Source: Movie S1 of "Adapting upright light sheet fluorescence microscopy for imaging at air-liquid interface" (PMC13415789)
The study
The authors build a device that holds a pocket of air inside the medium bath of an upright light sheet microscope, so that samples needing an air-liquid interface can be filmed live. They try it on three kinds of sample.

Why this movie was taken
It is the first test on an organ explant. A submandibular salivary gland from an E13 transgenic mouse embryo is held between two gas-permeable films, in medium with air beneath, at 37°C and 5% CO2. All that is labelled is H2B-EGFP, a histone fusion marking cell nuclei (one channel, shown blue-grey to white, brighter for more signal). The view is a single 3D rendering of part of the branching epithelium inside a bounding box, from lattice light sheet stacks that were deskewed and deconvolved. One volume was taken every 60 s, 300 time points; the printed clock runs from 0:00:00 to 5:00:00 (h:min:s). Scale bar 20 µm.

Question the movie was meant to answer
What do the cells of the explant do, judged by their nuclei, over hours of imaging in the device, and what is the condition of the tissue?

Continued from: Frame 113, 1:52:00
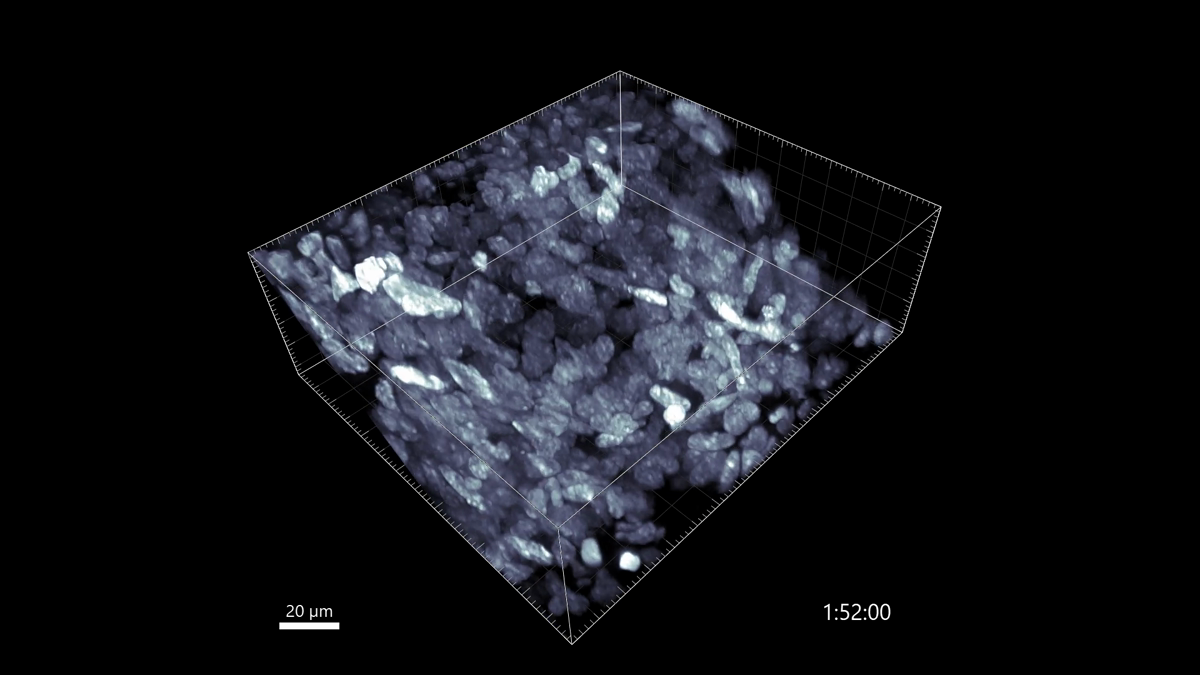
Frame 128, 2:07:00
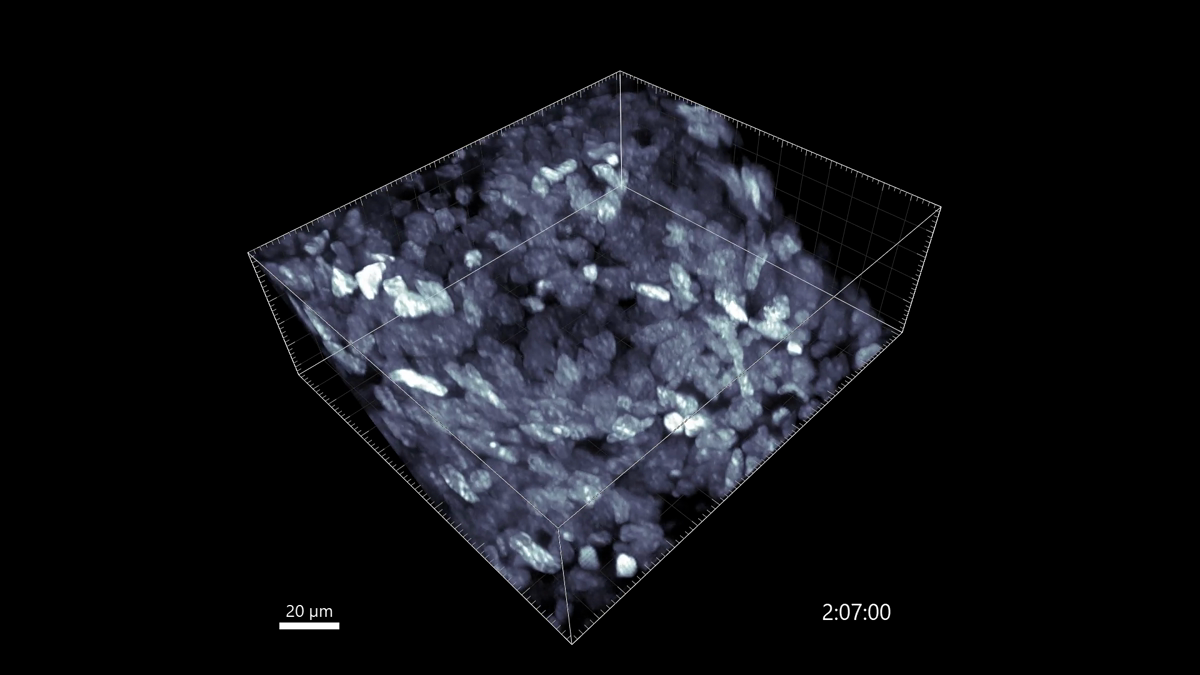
A migrating cell seems to have reached the suspected pyknotic body and stopped there. The thin nucleus suspected of crawling at 1:52 lies against the body at 1:54 and is no longer a long rod at 1:57. By 2:00 bright chromatin sits on that side, and by 2:04 it forms a distinct lobe. If this is the same nucleus, it has rounded up against the dying cell, as a phagocyte might before engulfment. The lobe is much brighter than the rod was, however, so late fragmentation of the pyknotic body is an equally good reading; no membrane marker can decide.

Another small, compact bright body becomes conspicuous along that margin by about 2:00 and persists, and one stands out in the interior by 2:07. Both probably hold condensed chromatin, though nearby nuclei also change between 1:57 and 2:00, so drift may have revealed them. The neighbouring long, bent nucleus retracts its arm, while near the opposite edge the ring-like nucleus becomes an angular wedge, further weakening mitosis. Most nuclei remain intact.

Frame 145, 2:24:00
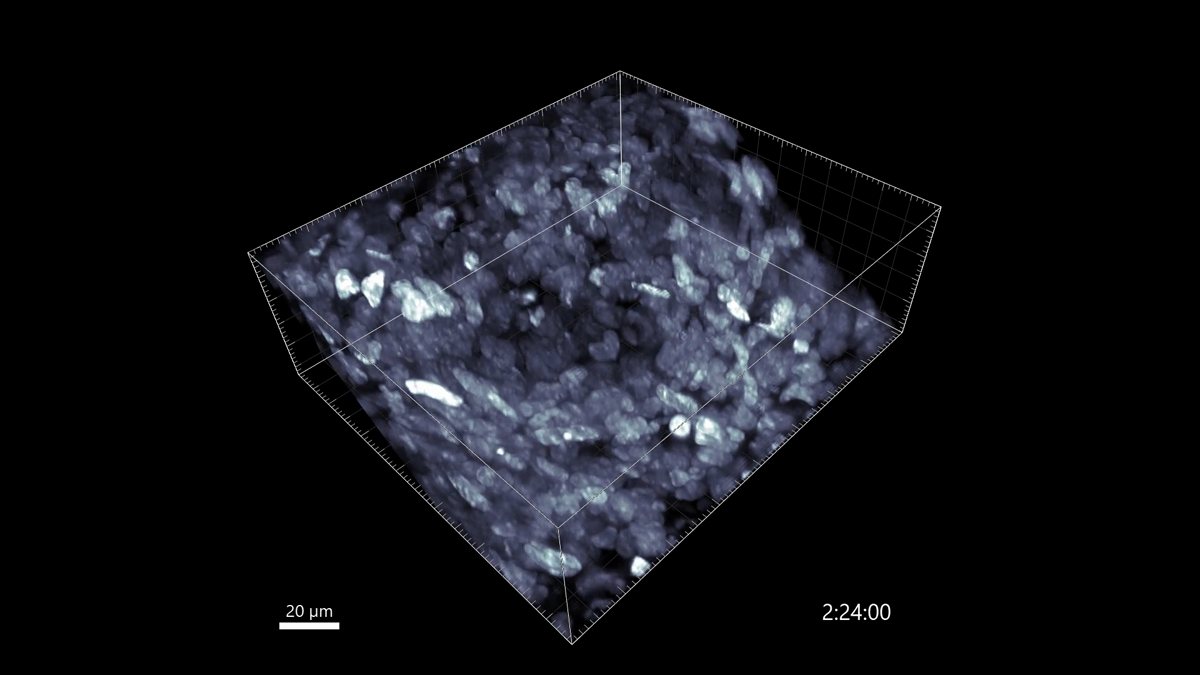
The suspected dying cell near the margin has not broken up, and its bright neighbour now looks like a separate, living cell. The adjoining lobe broadens from about 2:16 and by 2:24 is a textured nucleus with a dark cleft between it and the smooth, round pyknotic body. This weakens my 2:07 suggestion of late fragmentation, and neither engulfment nor clearance is visible.

A better candidate for fragmentation lies deep in the interior, where small bright pieces form an irregular string by 2:18 and have rearranged by 2:24. Apoptotic chromatin break-up is probable, although drift could be exposing older debris. Nearby, a nucleus becomes indented into a kidney shape by 2:16 and stays so, and a dim ring-like nucleus emerges beside it by 2:21. Deformation around neighbours fits the first; the ring is too faint to call prometaphase.

In the outermost gap, the companion nucleus fades from view again by 2:16, probably at the volume boundary. Most nuclei remain intact, and no new chromosome cluster like those of the first hour and a half stands out.

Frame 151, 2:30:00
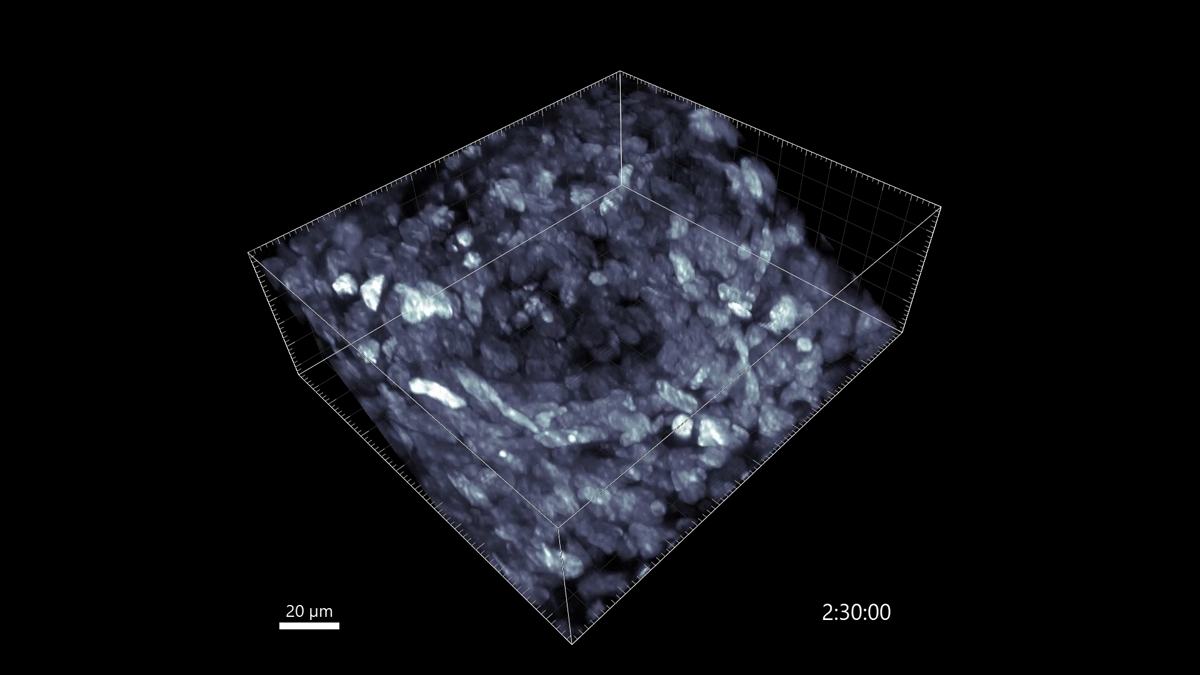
A cell in the curved band around the packed interior seems to extend along that band. Its nucleus is already a tapering rod about 25 µm long at 2:24, and by 2:29–2:30 its thin end has reached the next nucleus along the band, giving a strand of about 35 µm. Confined migration between aligned neighbours would fit, but a faint narrowing partway along by 2:30 makes two nuclei lying end to end as likely.

The tissue is also drifting again. The isolated bright cell in the outermost gap is sliced off at the volume boundary by 2:27, so it left the view rather than died. The indented interior nucleus thins to a crescent and fades, which could be clipping too.

The interior fragments spread into a looser cluster of small bright pieces by 2:30, strengthening the case for apoptotic break-up. Another compact bright body appears toward the far side from about 2:26, cause uncertain. The suspected pyknotic body stays whole, while its living neighbour becomes more angular.

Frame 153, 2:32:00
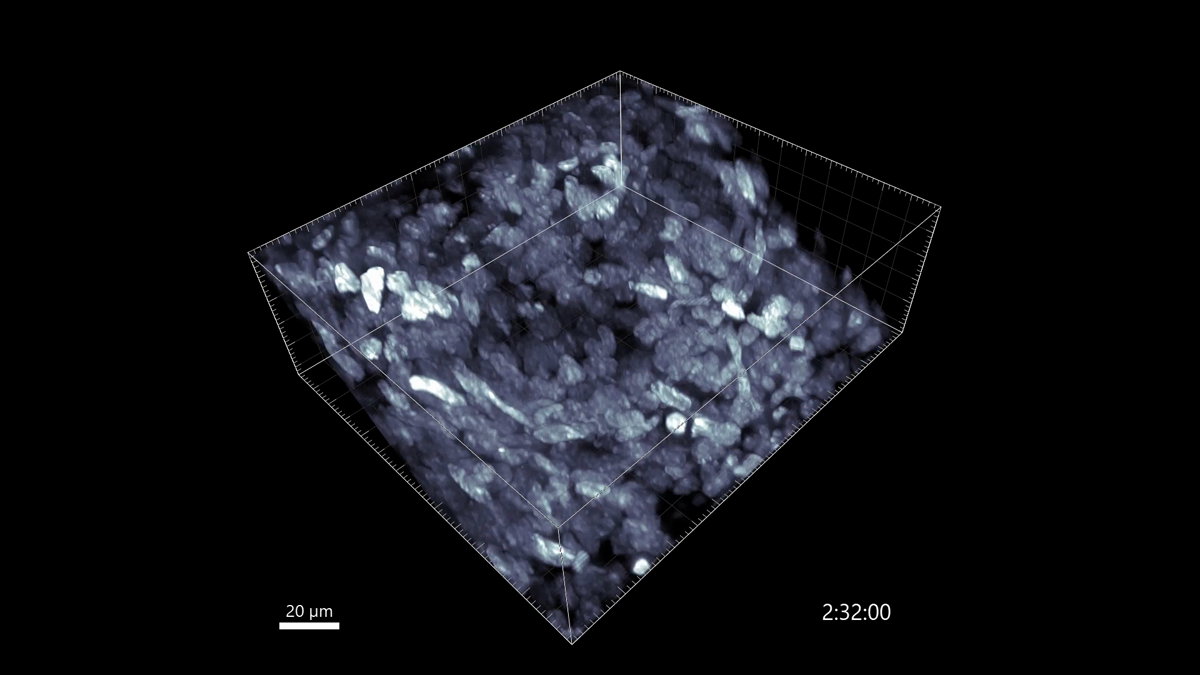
The explant has jumped relative to the imaged volume again, so most of this change is not cell behaviour. Nuclei look virtually identical at 2:30 and 2:31, perhaps a repeated volume, then change across the whole field by 2:32, far too fast and too widely for migration or death. Refocusing is a likely cause, since nuclei also look crisper, though abrupt tissue settling is possible.

A bright nucleus reappears in the outermost gap, probably the cell clipped at 2:27, supporting that it had not died. The cluster of apoptotic-looking fragments in the interior is now mostly hidden or out of view, which is not evidence of clearance. The suspected pyknotic body stays round and whole, but its living neighbour now shows a small bright part beside a broader, dimmer nucleus, so its earlier angular shape may partly have come from clipping or overlap. The long strand in the curved band persists but ends short of a separate nucleus, making end-to-end nuclei likelier for part of its length. The tissue remains largely intact.

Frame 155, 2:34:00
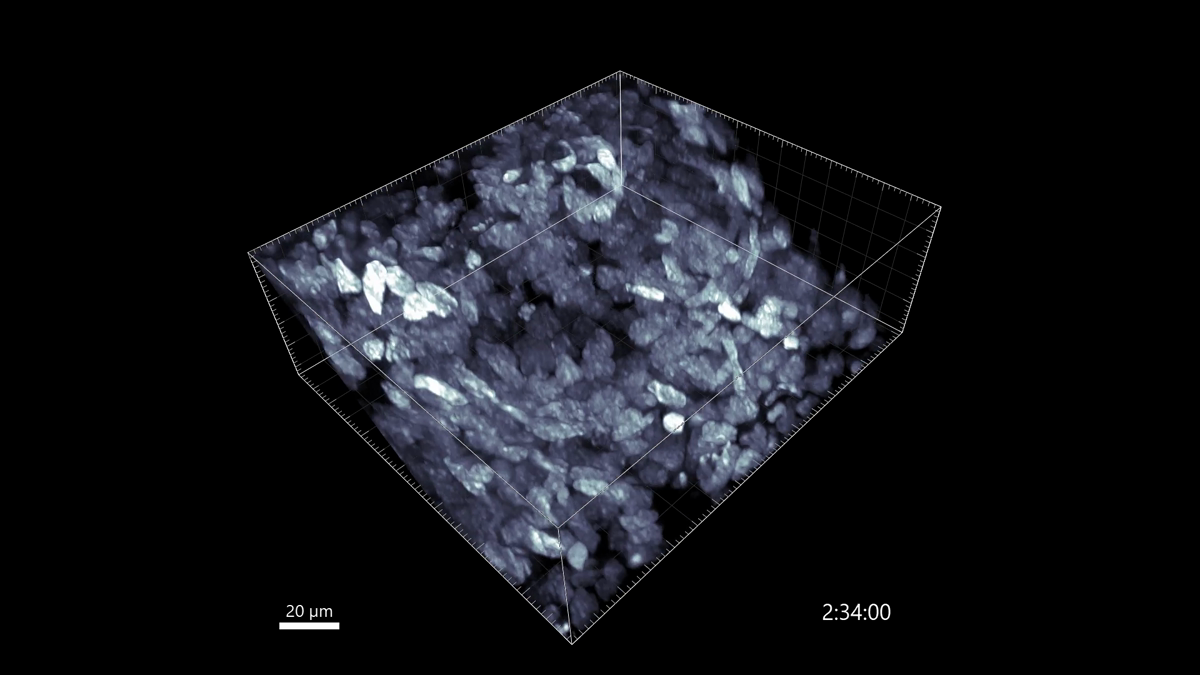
The explant's cells show no clear behaviour of their own here; the imaged volume has moved through the tissue again. Nuclei are indistinguishable at 2:32 and 2:33, then change together across the field at 2:34. Repeated volumes like this occur throughout the record, so the repeat itself says nothing about the cause; refocusing or abrupt settling of the tissue could each produce the jump. Cell speeds across these minutes cannot be trusted.

The suspected pyknotic body keeps its place and compact form, consistent with long-condensed chromatin. Its bright neighbour is gone from its side, and a cluster of nuclei with bright streaks is exposed nearer the gap. I cannot match the two, so this is neither migration nor clearance. In the outermost gap, the bright nucleus is reduced to a small remnant, probably clipped again. The long strand in the curved band now looks thinner and broken, further weakening my reading of one stretched nucleus. On the far side, crisp nuclei surround a dark hollow, perhaps a vessel or matrix-filled space. Most nuclei look intact.

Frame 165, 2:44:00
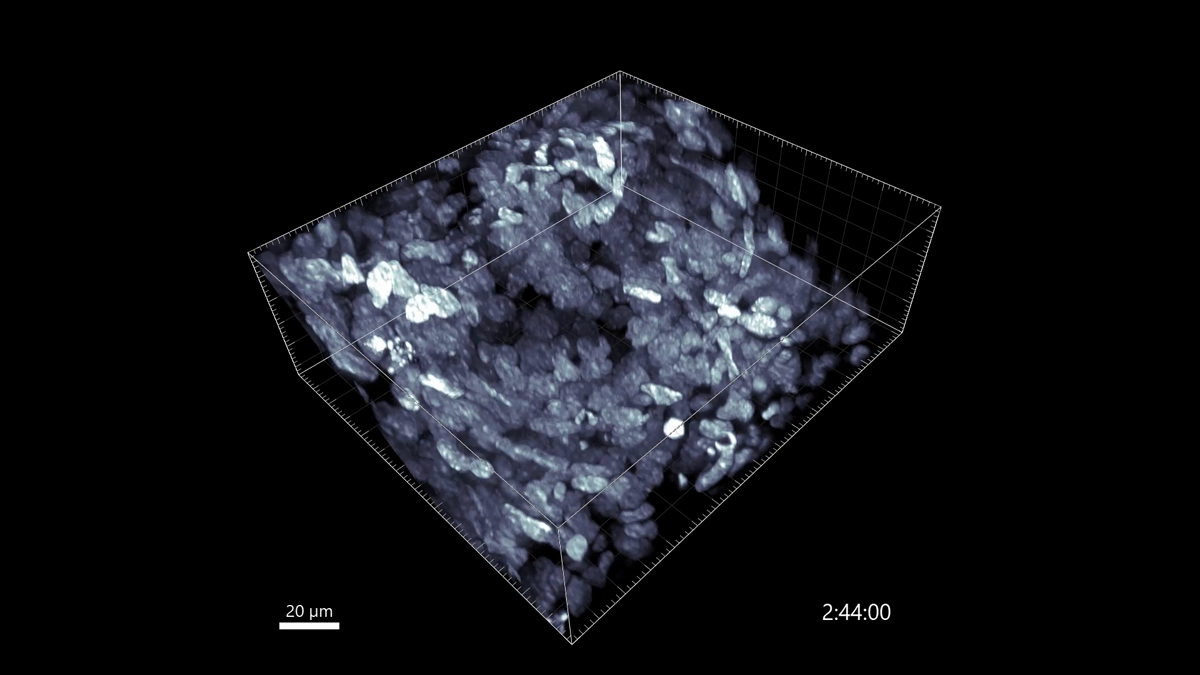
A cell at the margin opposite the gap is probably undergoing apoptotic nuclear break-up. Its chromatin is a loose cluster of short pieces at 2:34, brightens into speckles by 2:39, and by 2:44 is a ball of separate bright beads. A prometaphase chromosome cluster is less likely, because the beads are rounded and well separated. The nucleus beside it, still round and textured at 2:37, looks much brighter and more compact by 2:44, so a second cell may be condensing, or bright debris may lie on it.

Beside the gap, the streaked cluster of nuclei resolves by 2:39 into a bright nucleus curled around a round dark hole, with an elongated nucleus or tail below it, and this persists to 2:44. An unlabelled vacuole or phagosome indenting a live nucleus could produce this, though so could a strongly bent migrating cell.

Small irregular pieces also shift within the curved band from about 2:39; their origin is unclear. The suspected pyknotic body stays round and unfragmented. Nuclei at the outer margin thin out gradually, consistent with continued drift. Most nuclei remain intact, so death still looks scattered.

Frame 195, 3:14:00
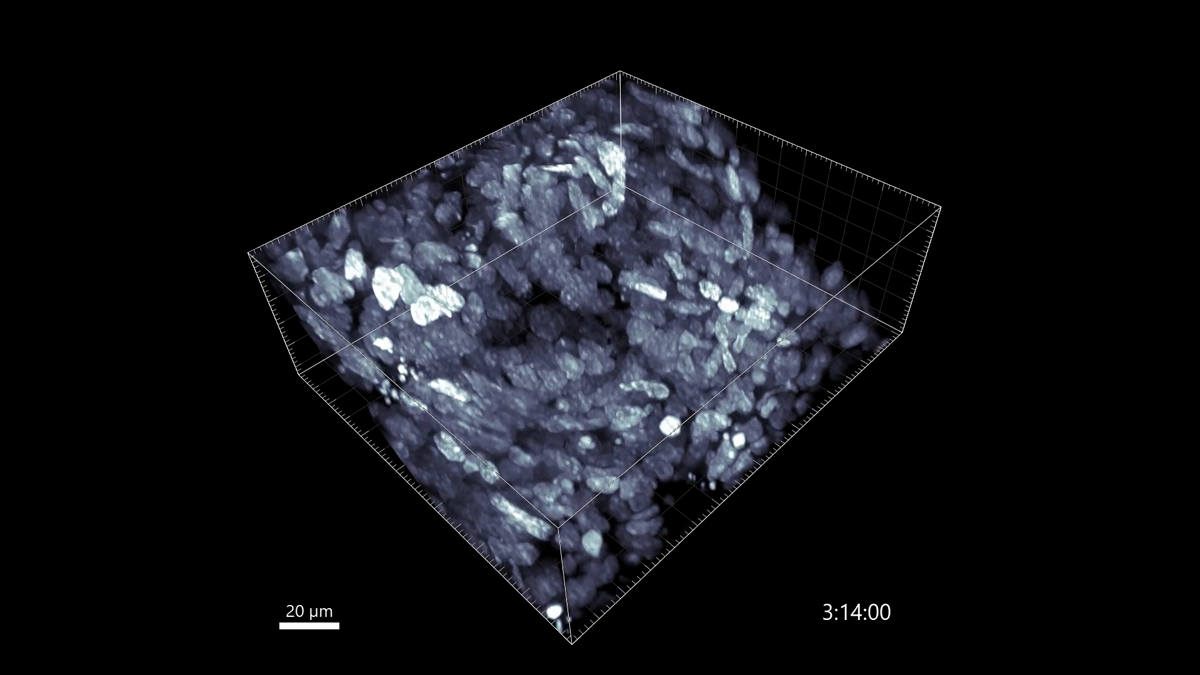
Apoptotic debris is probably being dispersed through the explant, and perhaps taken up by neighbours, while most cells stay intact. At the margin opposite the gap, the ball of beaded chromatin holds until 2:49, loosens by 2:54, and by 3:14 is a smaller group of beads with others spread along the tissue edge. This progression strengthens apoptotic break-up over prometaphase, although continuing drift may hide some pieces. Within the curved band, the irregular pieces give way by 2:49 to compact bright bodies, the larger one clearly round by 2:59 and dimmer by 3:14, as expected of another dying cell.

Beside the gap, the hooked nucleus opens into a rod by 2:59, so a bent, motile cell now fits better than one indented by a lasting phagosome. By 3:14 a compact bright body stands on it, either condensed chromatin or swallowed debris.

The suspected pyknotic body remains whole after hours, so its clearance is slow or absent. A blurred bright body returns at the volume boundary in the outermost gap by about 3:06, consistent with the clipped cell drifting back. No new mitotic figure stands out.

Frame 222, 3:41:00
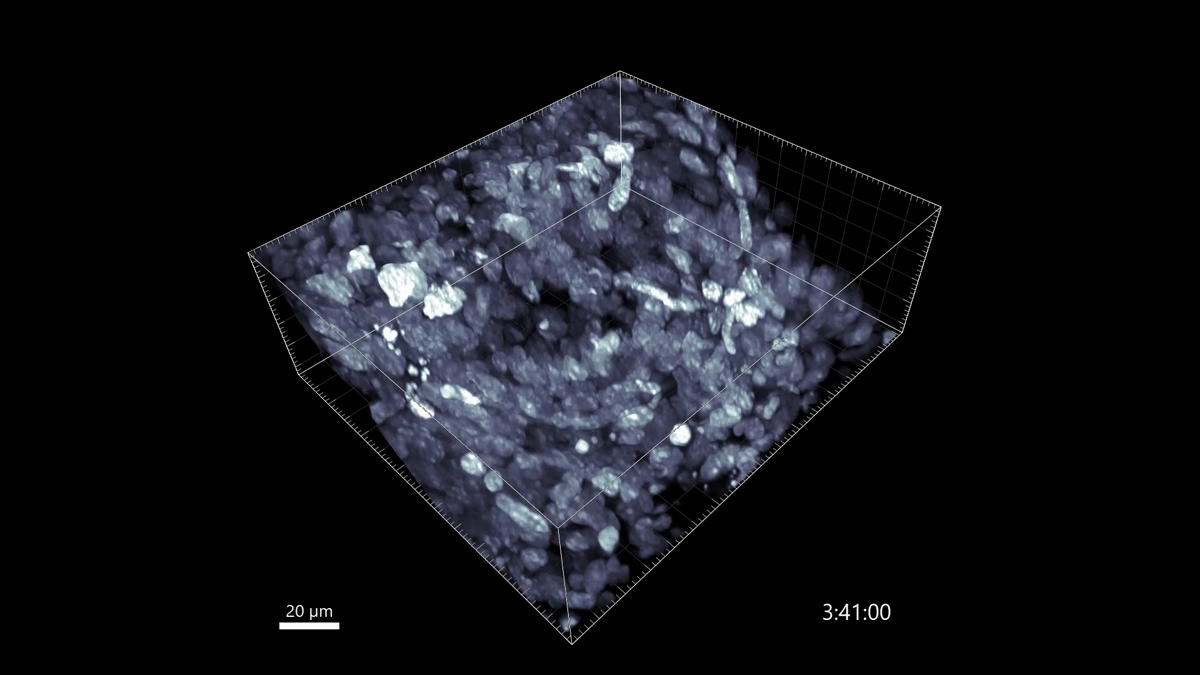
One fast-moving cell, probably a leukocyte, crosses the tissue. A bright, irregular nucleus stands near the long-lived pyknotic body at 3:31–3:32 and then holds a new place almost every minute: farther along the curved band at 3:33–3:35, near the gap at 3:36, against the condensed body in the band at 3:38–3:39, and in the packed interior by 3:41. Only one such nucleus lies along this path at each time while its neighbours stay put, so a single cell is the simplest reading. Its steps are about 6–25 µm, mostly 11–20 µm in a minute, plausible for amoeboid migration. It touches the condensed body and leaves without removing it.

That body, in the curved band, is probably completing apoptotic condensation. Its compact chromatin, already dimming at 3:14, is angular at 3:28, irregular and protruding at 3:32, and a smooth bright ball by 3:36 with a small satellite beside it. At the margin opposite the gap, a compact body near the beads also separates into smaller pieces by 3:36, as expected of nuclear break-up.

In the interior, a short rod lengthens to nearly 30 µm from about 3:28, by stretching or overlap. The body seen on the rod beside the gap is gone by 3:28, so lasting uptake is unsupported. Most nuclei remain intact.

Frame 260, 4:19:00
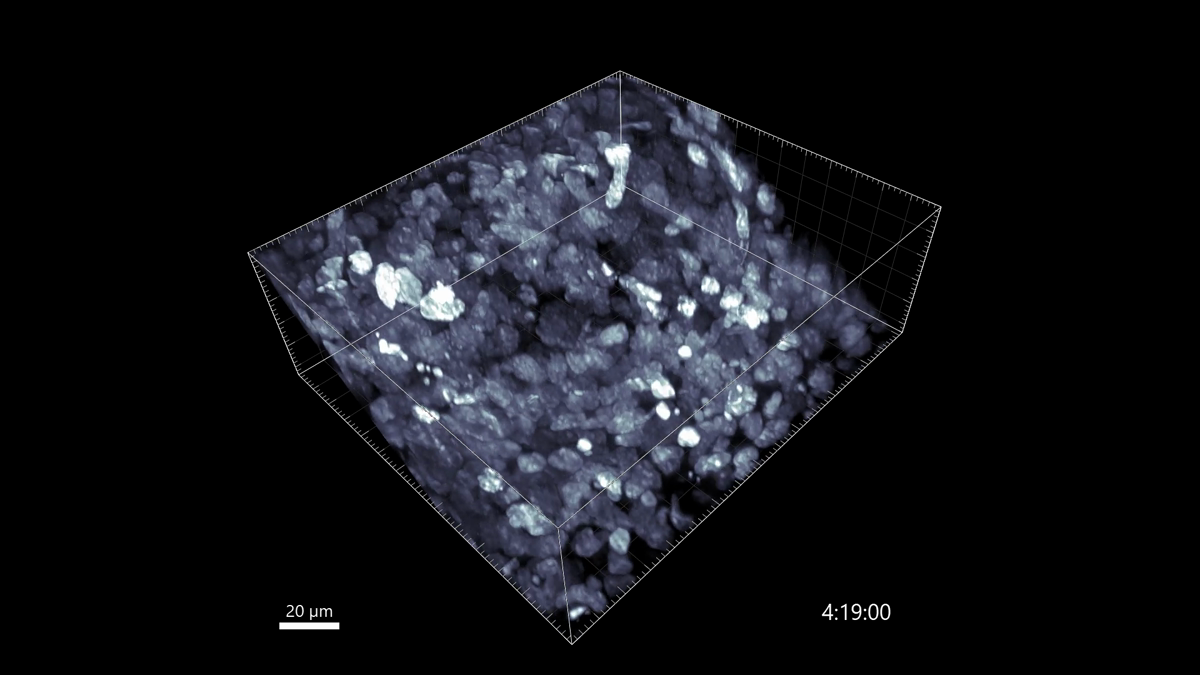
Fast-moving cells are the main activity here, and some reach dying cells. The nucleus followed at 3:41 can be traced through the far side of the interior until about 3:48. Another bright nucleus works along the interior rod at 4:03–4:07. From 4:10 a compact bright nucleus moves away from the interior, draws out into a rounded head and thin tail at 4:14–4:17, then shrinks to a small round profile by 4:19, as a leukocyte squeezing through and leaving the imaged volume would. A dimmer, ribbon-like nucleus bends around the rod over the same minutes.

Beside the long-lived pyknotic body, a textured nucleus emerges by 4:00, becomes triangular at 4:06, and has slid about 20 µm past the body by 4:10, where it stays. A smooth, compact ball with small satellites is exposed behind it from 4:08. The nucleus moves independently, so a motile cell beside condensed remains fits better than one cell breaking up or dividing.

More compact bright bodies stand out beyond it by 4:19, so death is probably more frequent here, but drift may have exposed some. The long interior rod shortens, leaving a separate bright spot near one end from 3:47. Near the opposite margin, a broad bright nucleus resolves by 4:00 into two adjoining ovals of unequal brightness, favouring overlapping cells sliding apart over division. The older pyknotic body still is not cleared.

